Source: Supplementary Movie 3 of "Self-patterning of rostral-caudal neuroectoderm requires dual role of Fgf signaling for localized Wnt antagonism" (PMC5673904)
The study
The authors grow mouse ESCs as floating 3-D aggregates (3000 cells each) in a chemically defined, growth factor-free medium in which they become neuroectoderm. Using knock-in fluorescent reporters, they ask how rostral and caudal regional identities arise and what Fgf and Wnt signalling do.

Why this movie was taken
To follow two genes live in the same aggregate before and around the time rostral marker expression begins. No drug treatment is mentioned. Six3::Venus (green) reports Six3, a rostral neural marker; Fgf5::Turq (cyan, nuclear-localised) reports Fgf5, an epiblast marker. Left: merge; centre: Six3::Venus alone; right: Fgf5::Turq alone in pseudocolour (no colour key given). The movie opens with a text card. Culture days 1.3 to 4; confocal time-lapse, the aggregate mounted in collagen. The printed clock, apparently hours:minutes, ends at 64:00. The stated interval is 4 h per frame, but the number of distinct frames suggests about 1 h, so rely on the clock. No scale bar is visible in the supplied frames.

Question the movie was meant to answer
When and where in the aggregate does each reporter signal appear, how does each change over time, and how do their distributions compare?

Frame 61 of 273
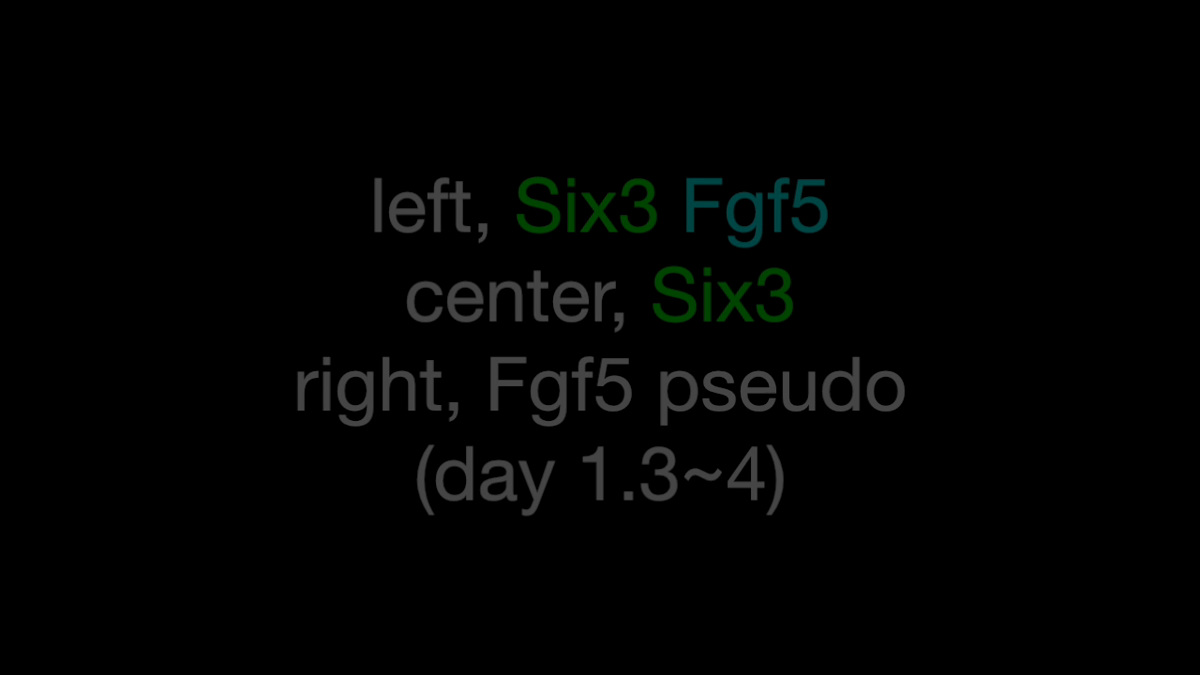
The system is a floating ball of about 3000 mouse ESCs at the start of neural differentiation. In medium without added growth factors, the cells leave naive pluripotency and pass through an epiblast-like state before becoming neuroectoderm. Fgf5, a secreted Fgf ligand, is switched on in the epiblast after implantation in the embryo, so nuclear Fgf5::Turq marks cells whose Fgf5 locus is active. Six3 is a homeodomain transcription factor of the most anterior neural plate, where it helps keep forebrain identity by repressing Wnt genes; Six3::Venus therefore reports rostral neural fate. Fgf and Wnt signals, by contrast, generally favour caudal fates in the embryo. With none supplied, any regional pattern must come largely from the cells' own signals and contacts.

The movie asks whether epiblast-type expression precedes, overlaps or excludes rostral expression, and where in the aggregate each arises. Both reporters lag their genes, because the fluorescent proteins must be made and mature, and signal can outlast transcription if the proteins are stable.

The aggregate itself is not yet in view: this frame is the fading title card, giving days 1.3 to 4. It says nothing about either reporter, so the starting state remains open. From the timing, the cells are probably entering the epiblast-like phase, before Six3 begins.

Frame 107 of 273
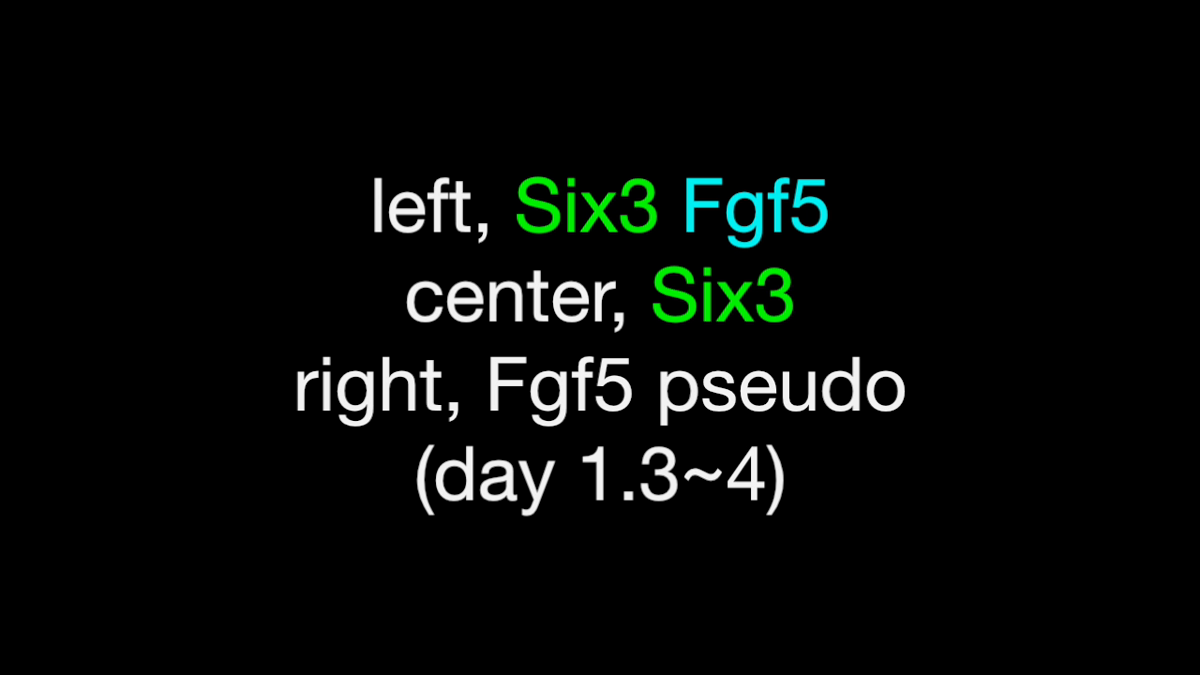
The aggregate is still out of view: the title card continues, so no culture time has passed and neither reporter can be read. The card brightened to full strength after the last note, so it was fading in there, and that dimness had nothing to do with Fgf5 or Six3 activity.

The coming images can separate several possibilities. If cells pass through an epiblast-like state before becoming rostral, Fgf5::Turq should rise first and fall as Six3::Venus appears. If Fgf5 shuts off unevenly, Six3 might start where Fgf5::Turq has declined, leaving the two signals in complementary regions. Broad overlap would instead suggest either real co-expression or Turq protein outlasting Fgf5 transcription. None of these is yet supported.

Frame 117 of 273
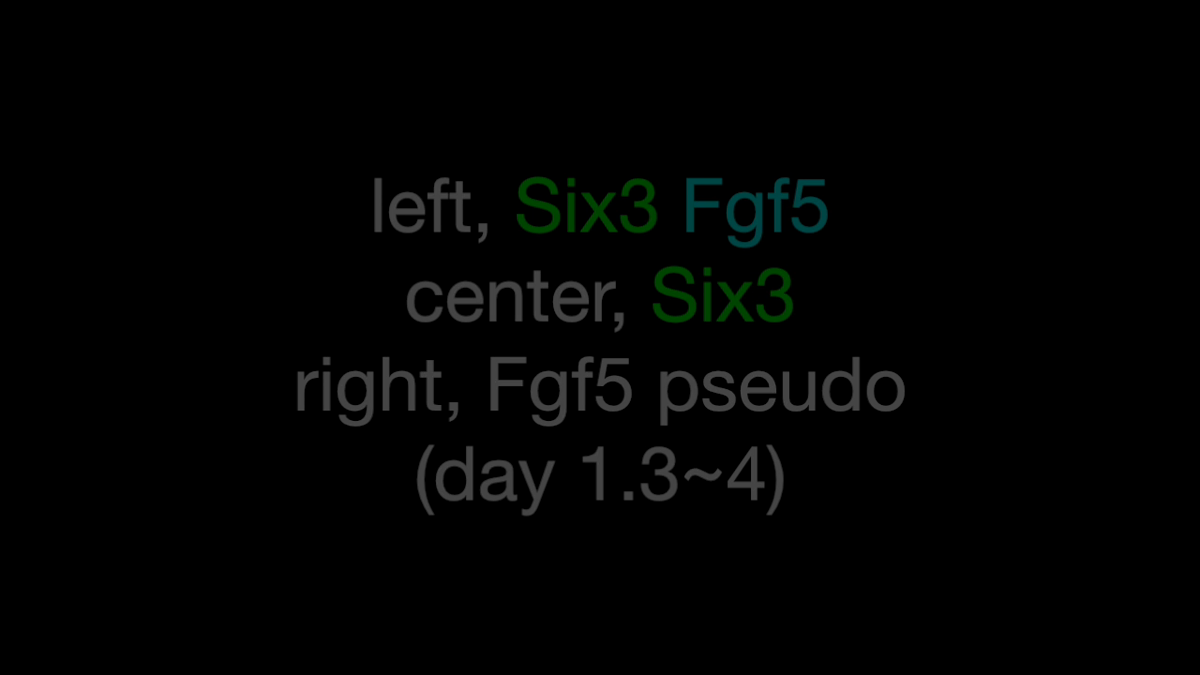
The aggregate has still not appeared, so neither reporter can be read and no culture time has passed. The title card is now fading out, and its dimming says nothing about Fgf5 or Six3 expression.

The first image of the cells will matter as a baseline. By day 1.3 the cells have had more than a day without added growth factors, so some may already have activated Fgf5. If Fgf5::Turq is present from the start, the movie will have missed its onset and can show only how it spreads, strengthens or declines. If nuclei are dark at first and then light up, its onset can be timed against that of Six3::Venus, allowing for reporter lag. Which of these holds is still unknown.

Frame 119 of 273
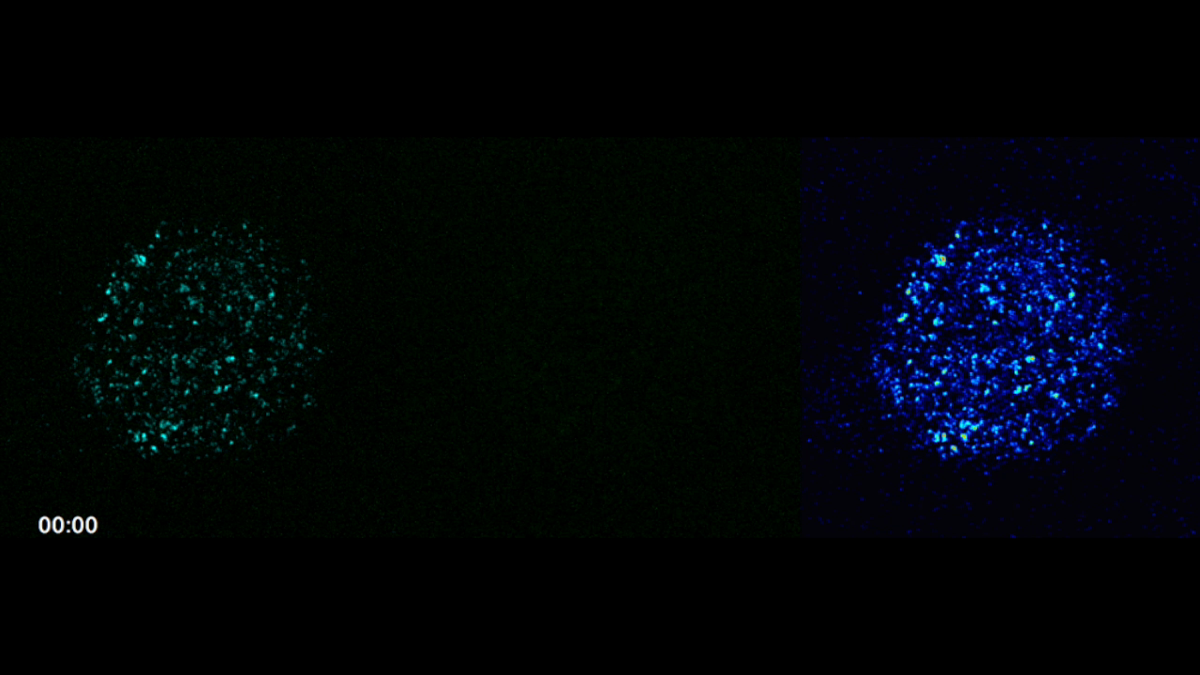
At day 1.3 the aggregate is a compact, roughly round ball with no detectable Six3::Venus, so the movie starts before the rostral reporter comes on. Weak, speckled Fgf5::Turq-channel signal is already scattered through it. A few stronger spots lie both inside and near the edge, with no clear core, rim or pole. If this is real reporter, individual cells are probably leaving naive pluripotency at different times, each activating Fgf5 on its own schedule before any region-wide pattern exists.

That reading is tentative. The signal is concentrated in the aggregate, so it is not all detector noise, but many specks look smaller than whole nuclei. Some could be autofluorescence or dying cells, and the pseudocolour exaggerates faint differences. This baseline therefore fits either low, patchy early Fgf5 activity or mostly background. A later rise into clearly nuclear signal would show Fgf5 activation under way, and would place it before Six3.

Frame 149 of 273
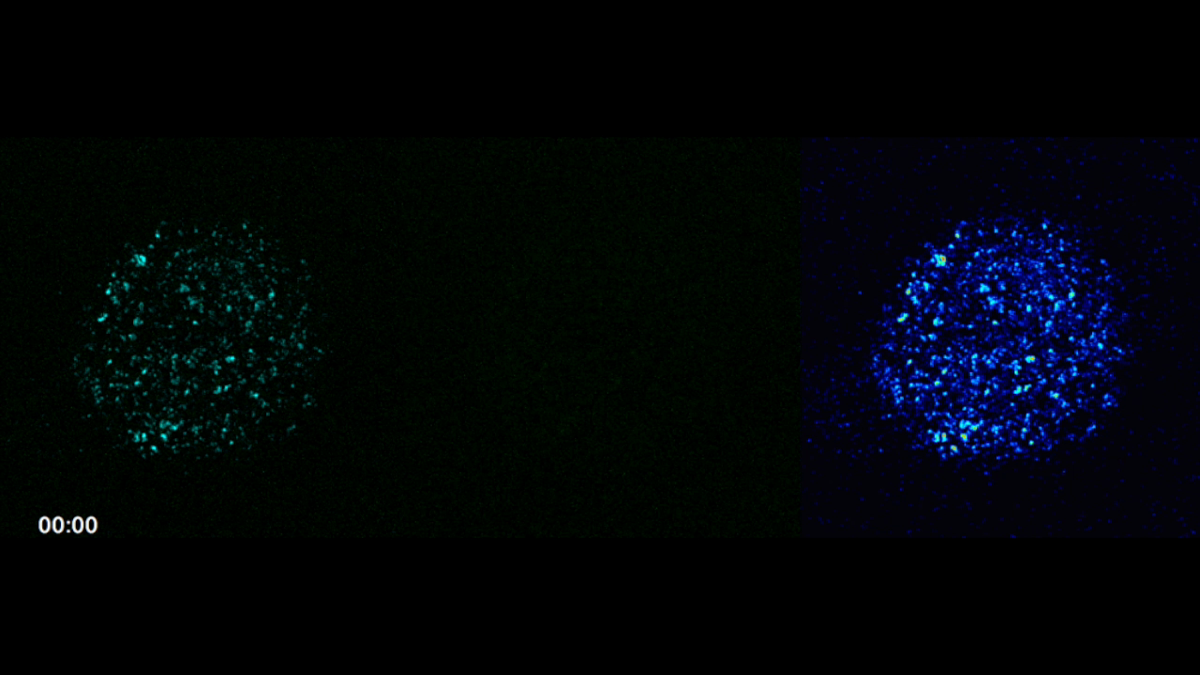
The aggregate has not advanced: the clock still reads 00:00 and every speck of Fgf5::Turq-channel signal sits exactly where it did, so this is the first time point held on screen. The persistence of the specks therefore says nothing about whether Fgf5 activity is stable, and it cannot separate true reporter from autofluorescence, because the same image is simply being repeated.

The day 1.3 baseline stands: Six3::Venus is undetectable, and the Fgf5::Turq channel carries only weak, scattered signal with no regional bias. Once the clock runs, Fgf5 activation should show as whole nuclei filling with signal and brightening over hours, whereas debris or autofluorescent granules would stay small and would not spread through the cell population.

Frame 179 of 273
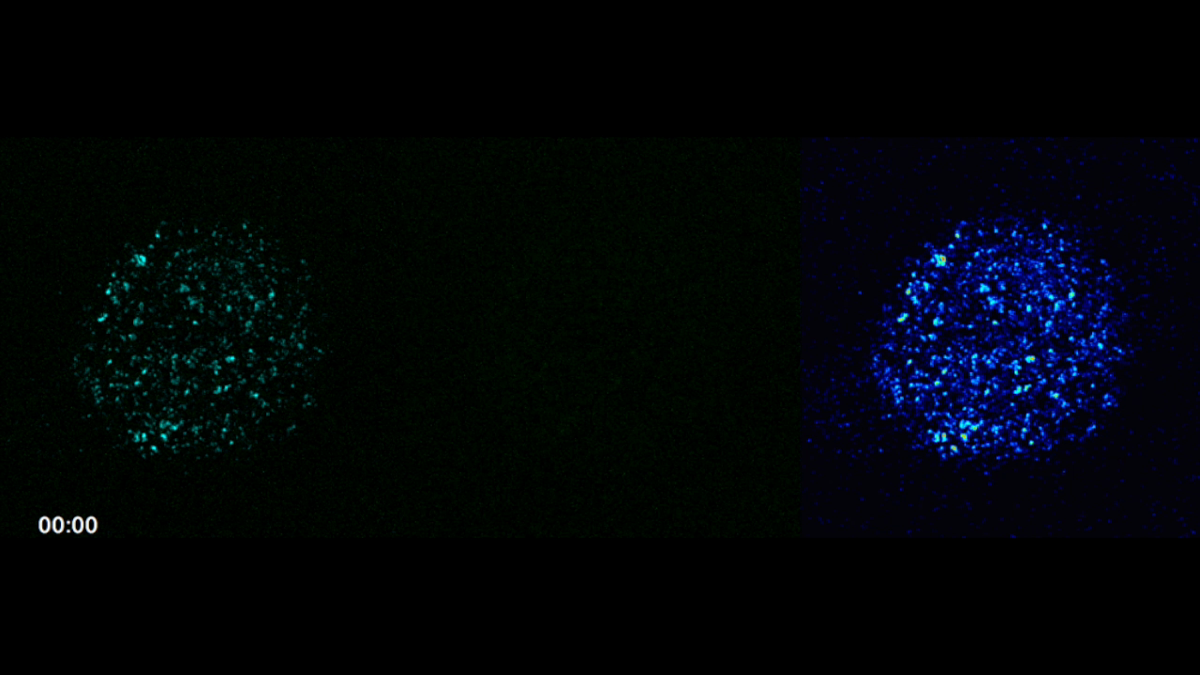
The aggregate is still at its first time point: the clock reads 00:00 and the Fgf5::Turq-channel specks are unchanged, so no culture time has passed and nothing new can be said about whether Fgf5 is rising or Six3 is starting. Six3::Venus remains undetectable, and the Fgf5::Turq channel stays weak, scattered and without regional bias.

This leaves the day 1.3 baseline, and its uncertainty between patchy early Fgf5 activity and background, exactly as before. Only the coming time points can show whether cells throughout the ball activate Fgf5 or whether one region leads.

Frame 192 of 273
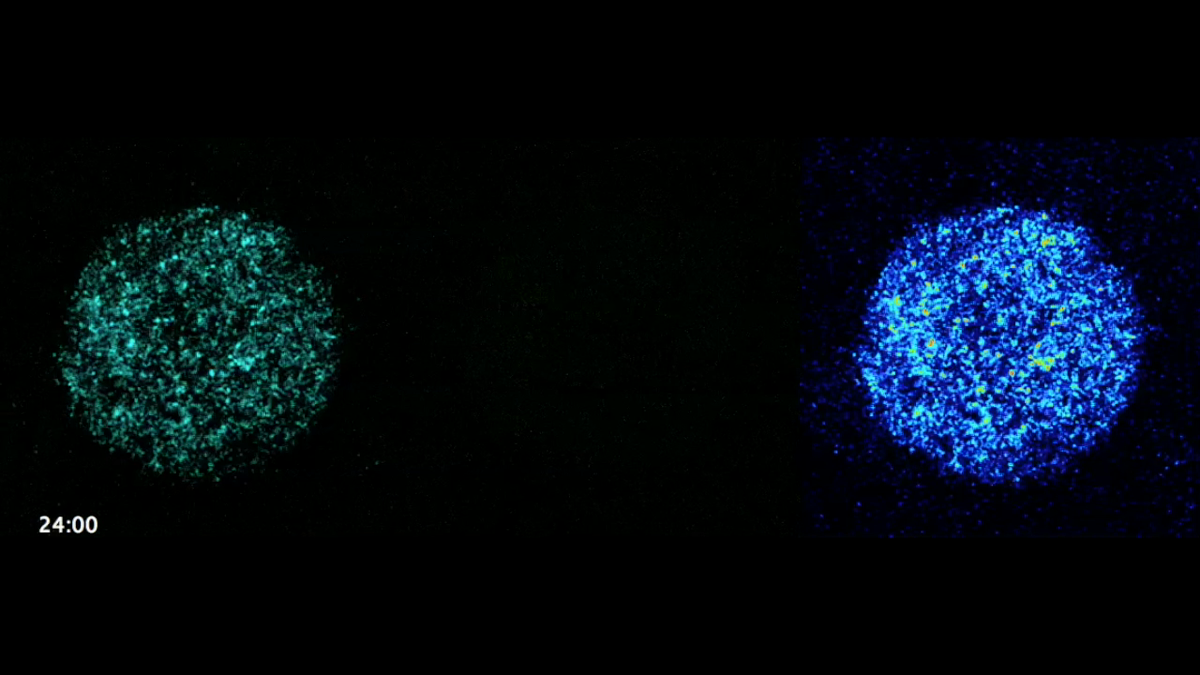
Cells throughout the aggregate activate Fgf5 during this first day of imaging, while Six3 stays off. Fgf5::Turq brightens about fourfold from sparse specks to a dense signal filling most of the ball by 24:00 (about day 2.3), with only a small pause near 12:00; Six3::Venus remains undetectable. An epiblast-like programme therefore precedes detectable rostral expression. In monolayers released from naive culture, autocrine cues are enough to switch on Fgf5 within about a day, and cells leave the naive state at different times [PMC5399622]. Self-made Fgf4 acting through Erk [PMC3958526], and Otx2 with Oct4 opening epiblast enhancers [PMC4818510], probably explain a rise without added growth factors.

Activation is widespread but not even. From about 16:00 one flank leads: its Fgf5::Turq is about one and a half to two times the ball's average at 16:00–24:00, although strong patches also occur elsewhere by 24:00. An early regional bias in leaving naive pluripotency could produce this, but clearer imaging of that side could too. By 24:00 the centre is as bright as the rest, so there is no rim-to-core gradient. The labelled ball widens by roughly 15%, consistent with proliferation, though brighter edge cells would exaggerate this. The sustained rise favours real reporter over background, although the signal stays more finely grained than nuclei, so single cells are not resolved.

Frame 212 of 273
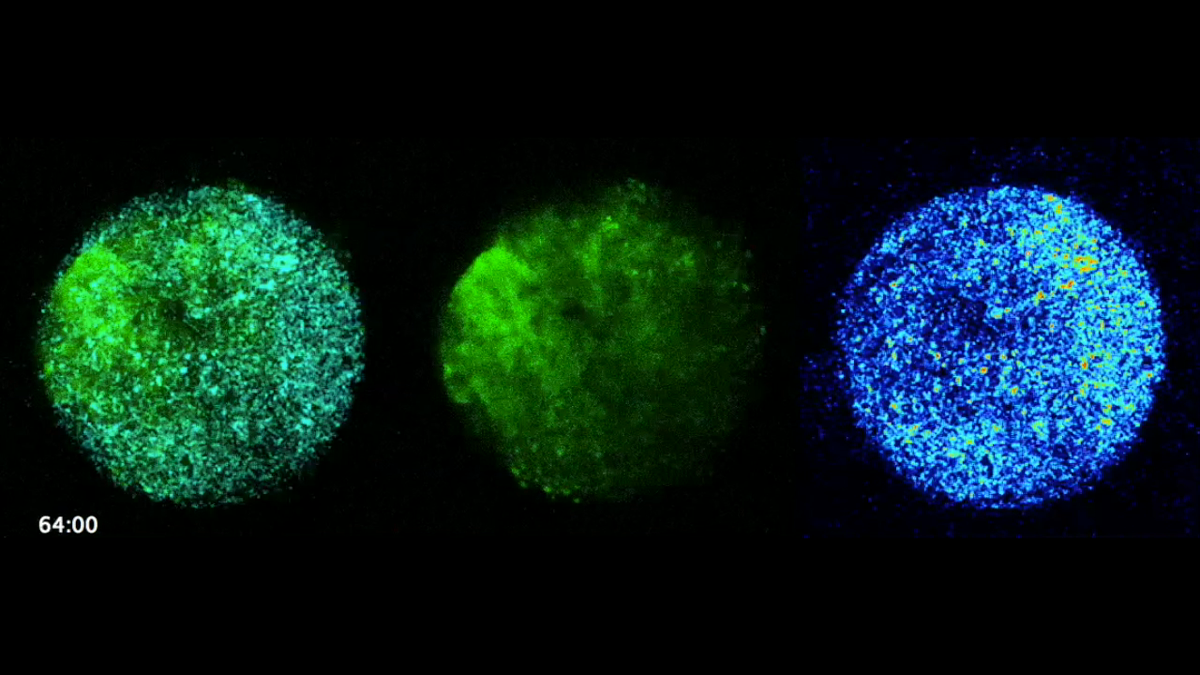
Cells on the flank that already led in Fgf5 pass from an epiblast-like state towards rostral neural fate, breaking the aggregate's symmetry. Fgf5::Turq concentrates there by 32:00–36:00, and the whole ball is brightest around 48:00. The first clear Six3::Venus is not in this focus: a compact cluster appears between 32:00 and 36:00 at the rim, roughly a fifth of the way round, where Fgf5::Turq is only about average. It fades after 40:00–44:00 into separate rim spots, so it may be a few early Six3 cells or dying, autofluorescent ones, and it does not grow into the main domain. That domain emerges within the Fgf5-high flank, barely above background at 36:00–40:00 and clear by 44:00, then brightens about tenfold by 64:00, with weaker signal elsewhere.

In the main domain, therefore, Six3 rises while Fgf5 is still high, so the two first overlap. High Fgf5 is not enough to predict Six3, because another Fgf5-rich region opposite, nearly as bright at 48:00, lags far behind. From 48:00 Fgf5::Turq falls by about 60% in the Six3 domain and also fades in the centre; the opposite flank dips only slightly and is brighter again at 64:00 (day 4). The two patterns thus change from overlapping to partly complementary.

This fits the leading flank maturing first, with epiblast factors lost as rostral regulators take over. Six3's known repression of Wnt1 [PMC3781296] could reinforce the divide. The opposite flank may simply be delayed, or may hold a more caudal-biased state; these reporters cannot distinguish the two.

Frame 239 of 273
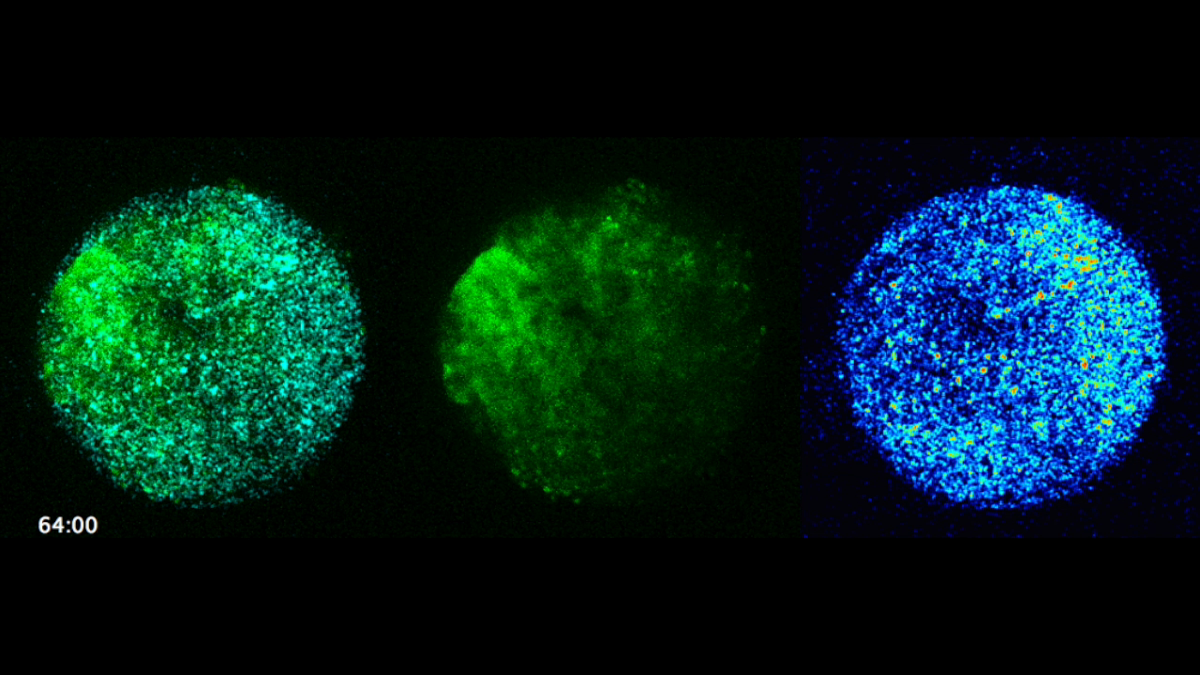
The aggregate has not advanced: the clock stays at 64:00 and both reporter patterns are the same, so this is the last time point (day 4) held on screen. The slight sharpening and dimming of Six3::Venus is video compression, not loss of Six3 expression.

The end state is a polarised but incompletely divided tissue. Six3::Venus is strongest in one domain at the edge and fades gradually into weaker patches elsewhere, while Fgf5::Turq is highest on the opposite flank. Scattered Fgf5::Turq signal persists inside the Six3 domain, so the two are not strictly exclusive. Either some cells there still express Fgf5, or Turq protein has outlasted its transcription; without single-cell resolution, real co-expression cannot be told from a mixture of neighbouring cells. The small dark area near the centre is low in both channels, so it probably reflects a cavity, dead cells or light loss at depth, not a third fate.

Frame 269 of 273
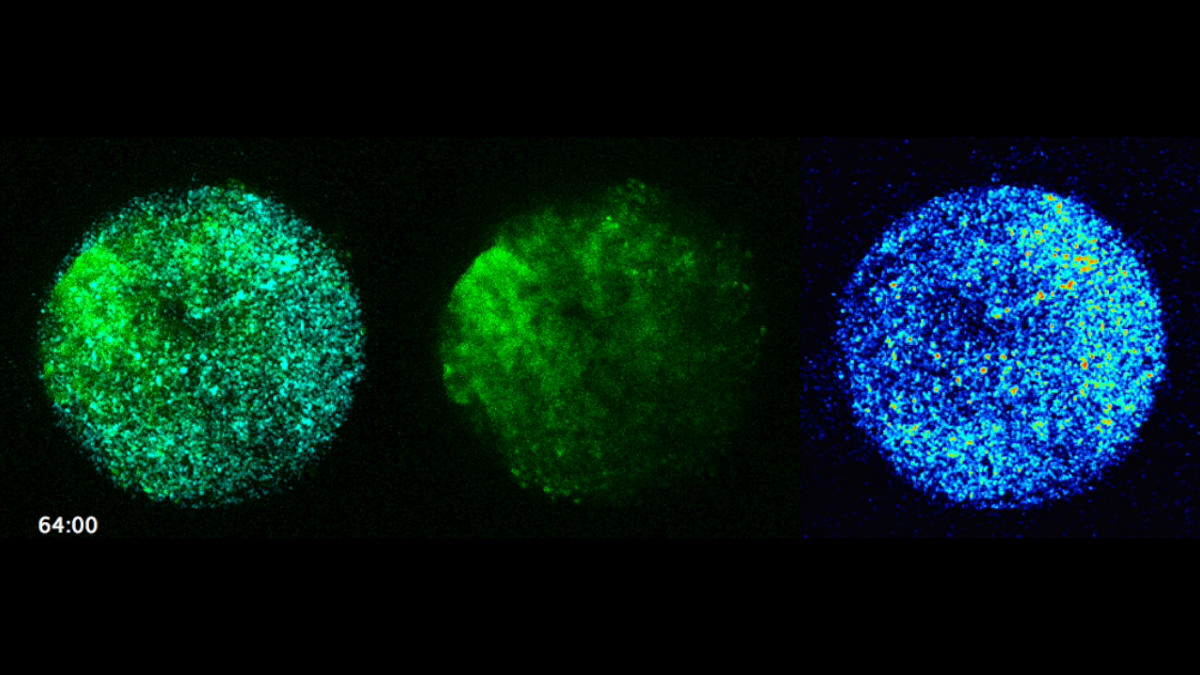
The aggregate has not advanced: the clock still reads 64:00 and both reporter patterns are unchanged, so the day 4 image is simply being held. The hold cannot show whether the Six3-high and Fgf5-high domains are stable.

Taken together, the movie supports a sequence in which Fgf5 activation spreads widely through the aggregate first, and Six3 then rises mainly within an Fgf5-rich flank, where Fgf5::Turq later declines. The end state, with Six3::Venus strongest on one flank and Fgf5::Turq on the other, therefore probably reflects regional differences in leaving the epiblast-like state. Because imaging stops here, the Fgf5-high flank could still switch on Six3 later or take another fate. Two reporters in one untreated aggregate also cannot show whether Fgf or Wnt signalling causes the asymmetry; that needs perturbing the pathways.

